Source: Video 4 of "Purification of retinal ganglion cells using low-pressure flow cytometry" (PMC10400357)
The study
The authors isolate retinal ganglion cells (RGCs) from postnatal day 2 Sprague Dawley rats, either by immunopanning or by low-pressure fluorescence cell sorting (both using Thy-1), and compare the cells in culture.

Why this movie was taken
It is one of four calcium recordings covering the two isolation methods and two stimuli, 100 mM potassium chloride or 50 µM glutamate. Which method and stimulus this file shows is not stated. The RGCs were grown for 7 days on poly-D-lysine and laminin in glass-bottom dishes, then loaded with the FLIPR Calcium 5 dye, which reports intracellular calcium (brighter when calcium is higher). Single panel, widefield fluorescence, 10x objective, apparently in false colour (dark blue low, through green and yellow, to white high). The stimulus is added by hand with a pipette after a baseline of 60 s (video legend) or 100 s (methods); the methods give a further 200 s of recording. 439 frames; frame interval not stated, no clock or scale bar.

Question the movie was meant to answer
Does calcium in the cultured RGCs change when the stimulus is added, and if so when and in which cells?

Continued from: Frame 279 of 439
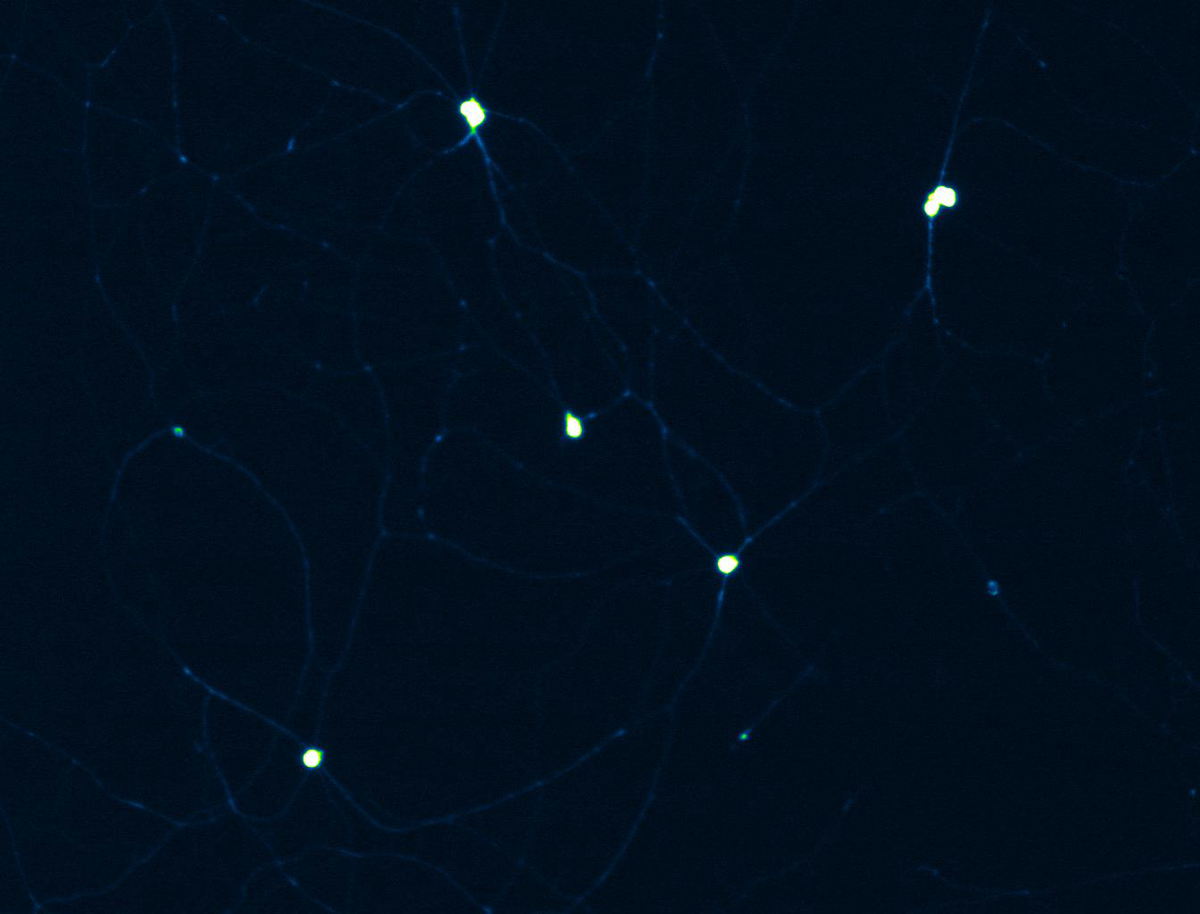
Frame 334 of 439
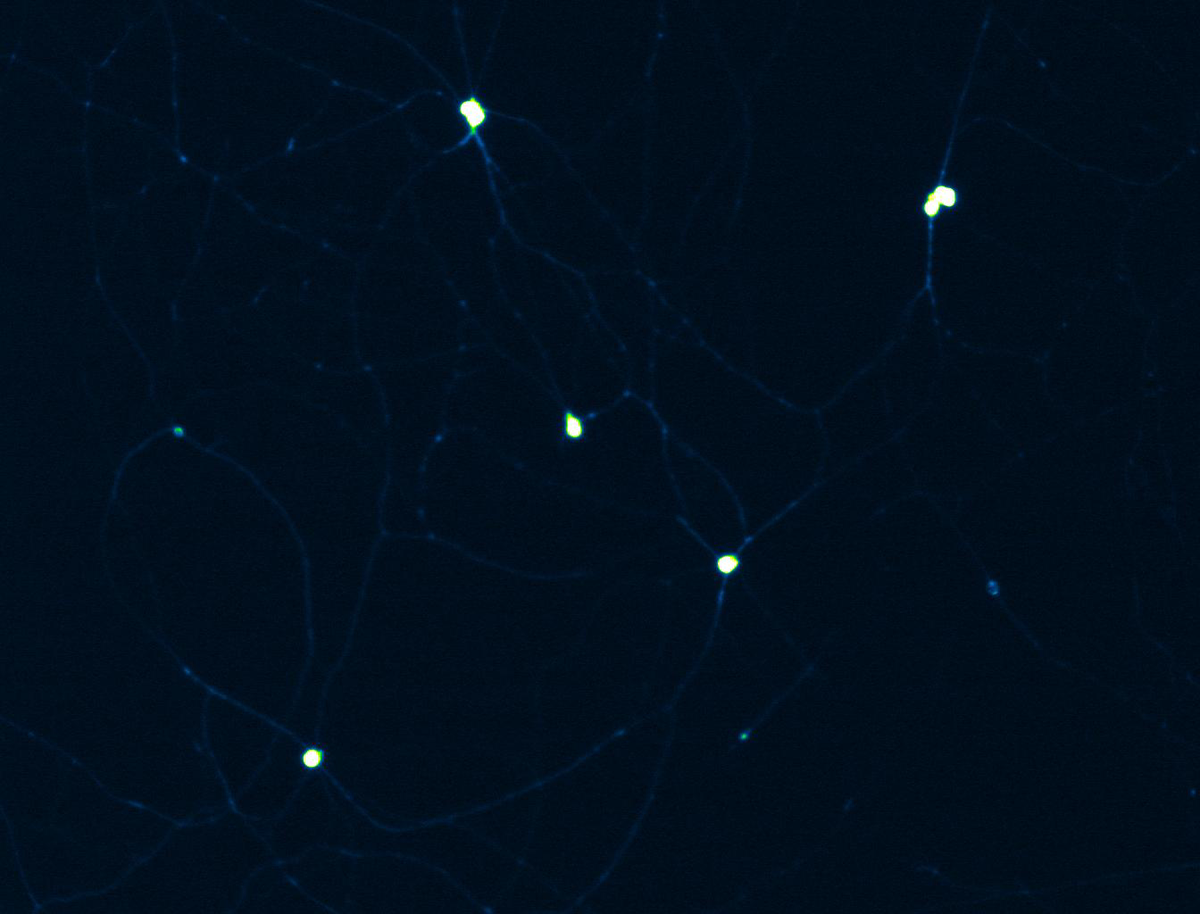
The ganglion cells still hold raised calcium, nearly four minutes after the rise began if frames are about 1 s apart. The somata stay at the display limit, their saturated areas only a few percent smaller, and no cell returns to baseline or fires a new visible transient. Calcium entry therefore probably still nearly balances removal, although slow changes within the saturated somata would be hidden.

The neurites lose a little more signal across the whole field, and the unsaturated swellings at the far left and below the central neuron look slightly dimmer. This could be continued slow extrusion, as expected where membrane area is large relative to volume. The fade is small, gradual and widespread, so slight defocus could also contribute. Bleaching is a weaker explanation, because the neurites did not fade over a similar span of baseline, though a small part cannot be excluded.

The main branches remain continuous, with no new beading.

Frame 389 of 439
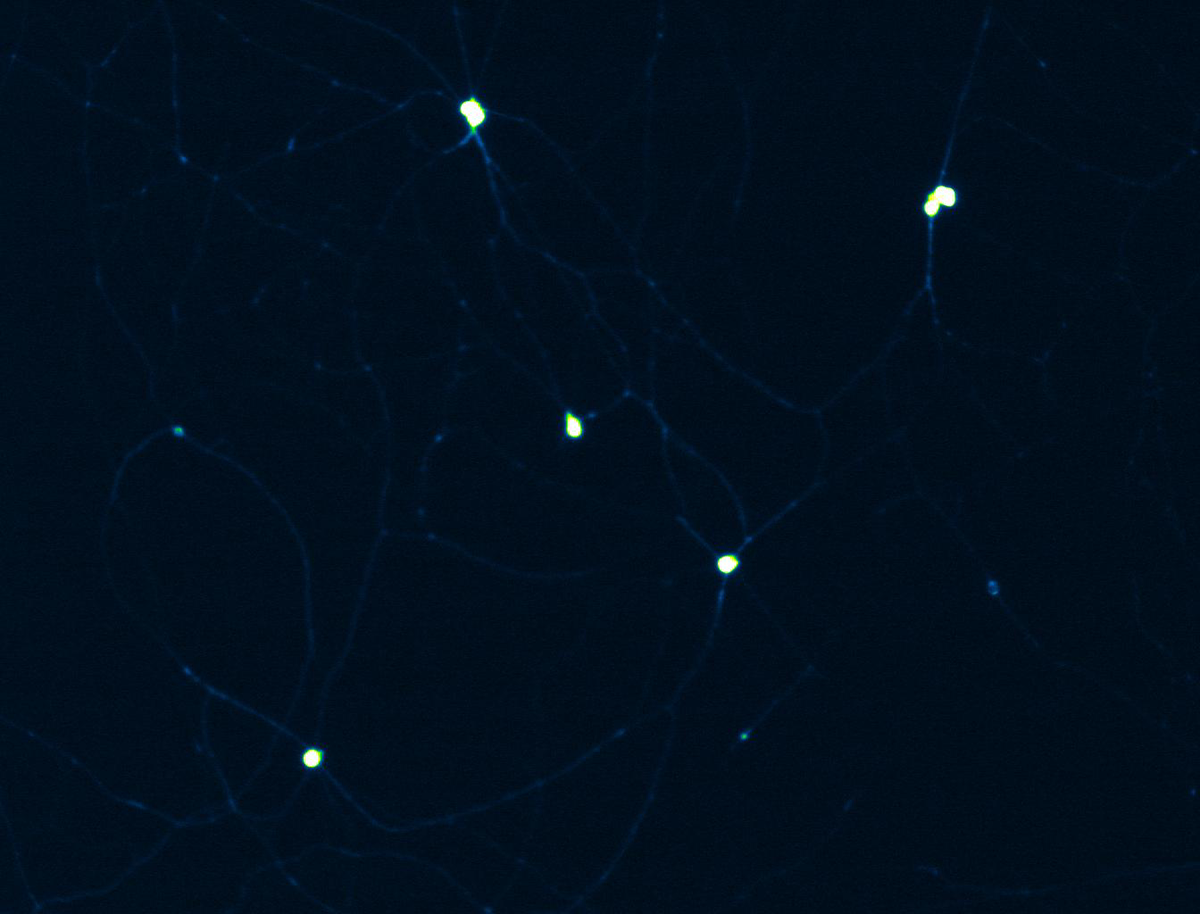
The ganglion cells still hold raised calcium, some 280 s after the rise began if frames are about 1 s apart. Every soma stays at the display limit, with saturated areas about 5% smaller, and no cell recovers or fires a visible new transient. Removal is probably only slightly ahead of entry, though saturation would hide slow drifts.

The neurites lose a little more signal, now visibly including some longer branches between cells, such as the one running from the right-hand clump toward the lower central neuron, as well as the thinnest processes. Slow extrusion could explain this, but a small fade shared by neurites of different calibre also fits slight defocus. The unsaturated swellings change little.

The main branches and their swellings keep their places, without new beading or retraction. The lasting elevation fits continued stimulation, but glutamate or potassium could each sustain it, so the stimulus remains unidentified.

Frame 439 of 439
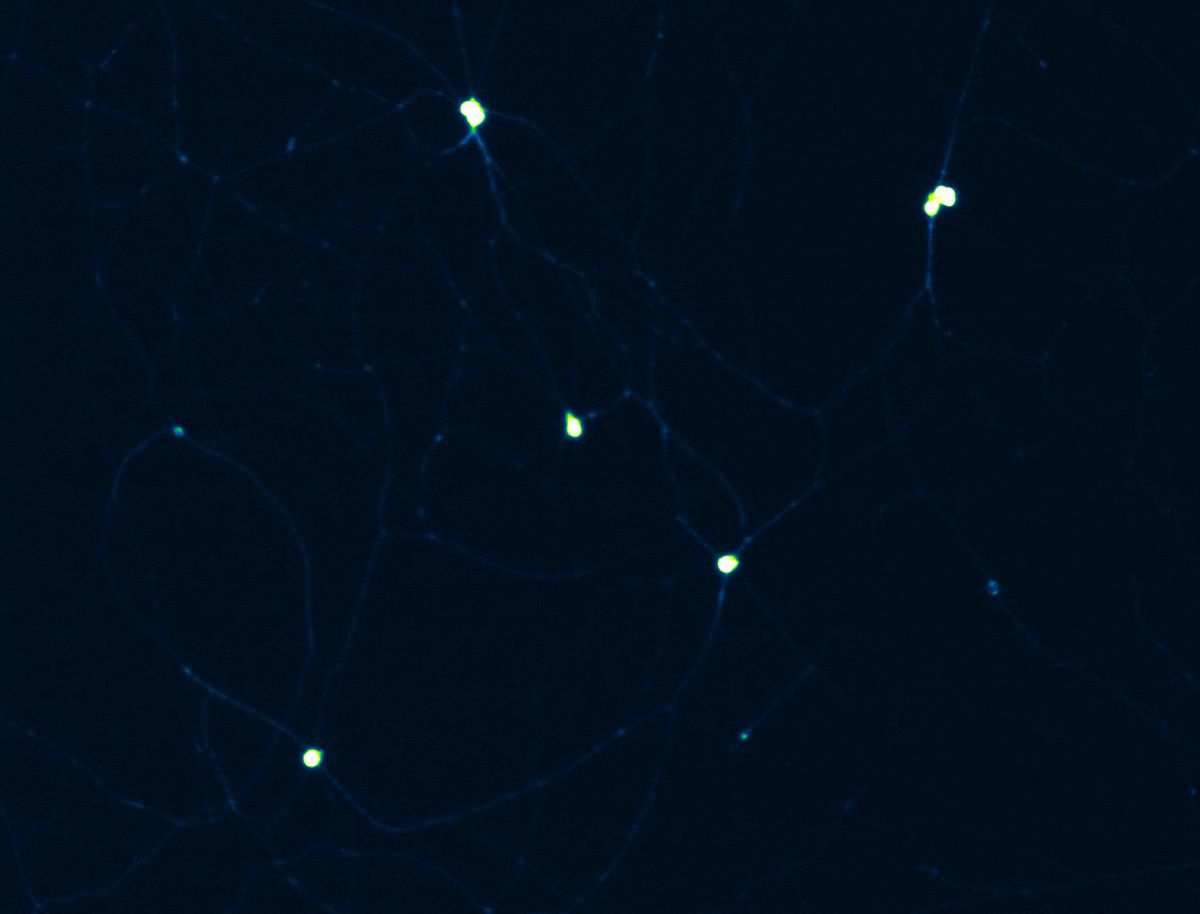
The ganglion cells end the recording with calcium still raised, some 330 s after the rise began if frames are about 1 s apart. All visible somata stay at the display limit, with saturated areas about 4% smaller than at frame 389. The neurites continue a small, widespread fade, and the unsaturated swellings change little, so slow extrusion and slight defocus remain possible.

Calcium therefore rose in every visible soma within about three frames, at frames 108 to 110, and along most neurites. The neurites then recovered partly, keeping roughly a third to a half of their rise. The somata may have recovered a little, since their saturated areas have shrunk by more than a third since frame 114, but saturation and focus leave their decay unmeasured. Removal thus exceeded entry after the peak, without returning the cells visibly to baseline, which fits a continuing entry. The shared rise shows that these cells retained working calcium-entry pathways after isolation and a week in culture. It does not reveal the stimulus or isolation method, and survival afterwards is untested, although the arbors remain continuous.

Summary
Resting ganglion cells keep cytosolic calcium low by matching leak with pumping, exchange and ER uptake. These cells held that balance until frame 107, apart from slow, unshared drifts such as a moderate climb in the central neuron. The file gives no frame interval. The paper's three companion recordings have 300–308 frames and respond near frames 105–121, so about 1 s per frame is likely. From frame 104 the image shifted and sharpened, probably as liquid was added. At frame 108 the upper, central and lower left somata jumped together; the lower central neuron and the dim cell of the right-hand clump saturated by frame 109, and that clump's brighter cells mostly by frame 110. Calcium rose along neurites too fast for diffusion from the soma, so entry was probably local, through voltage-gated channels, glutamate receptors or both. A second set of neurites brightened by frame 113–114.

Removal then exceeded entry: the neurites lost about a third of their rise by frame 132 and roughly half by frame 169, and the saturated somatic areas shrank by about a fifth. From about frame 224 to the end, removal ran only slightly ahead of entry and calcium stayed above baseline. Focus softened after the peak and exaggerates the fade; bleaching is unlikely to dominate, because the baseline neurites did not fade.

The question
The movie answers this partly. Calcium rose in every visible soma at frames 108–110, and in most visible neurites by frame 114. Frames 1–107 show the baseline, frames 108–114 the rise, and frames 132–439 the incomplete recovery. At 1 s per frame the rise fits the 100 s baseline of the methods, and the optical disturbance just before it marks the probable addition, as in the companion recordings. Without a vehicle control a mechanical effect of pipetting cannot be excluded, though an elevation lasting over 300 frames makes that less likely. Saturation hides somatic peaks and decay. Few cells are in view, and neither the stimulus nor the isolation method can be identified.

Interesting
First, some neurites responded after their neighbours, even within the same region (frames 111–114), while focus was nearly constant. They may be axons with different channels or thresholds, or may simply hold less dye; in rat retina, axonal calcium signals depend on L-type channels alone, unlike those of the somata (PMC3885580). I am fairly sure of the delay, unsure of the cause. Faster imaging with a ratiometric indicator, followed by ankyrin-G and MAP2 staining, would test this.

Second, in the right-hand clump the cell dimmest at baseline rose first, at frames 108–109, and its touching neighbours followed at about frame 110. This could reflect subtype, excitability or cell health. Confidence is moderate, because the brightest cells had little display range left and the image moved slightly just then. Unsaturated imaging, patch recording and subtype markers would help.

Third, swellings on distant processes brightened strongly; the one below the central neuron stayed clearly above baseline to the end, while the one at the far left nearly returned to it. They may be growth cones or varicosities with dense calcium channels, or just thicker, dye-rich places. The response is clear, their identity uncertain. Actin and synaptic-vesicle staining, and nifedipine or NMDA-receptor blockers during the plateau, would distinguish these.

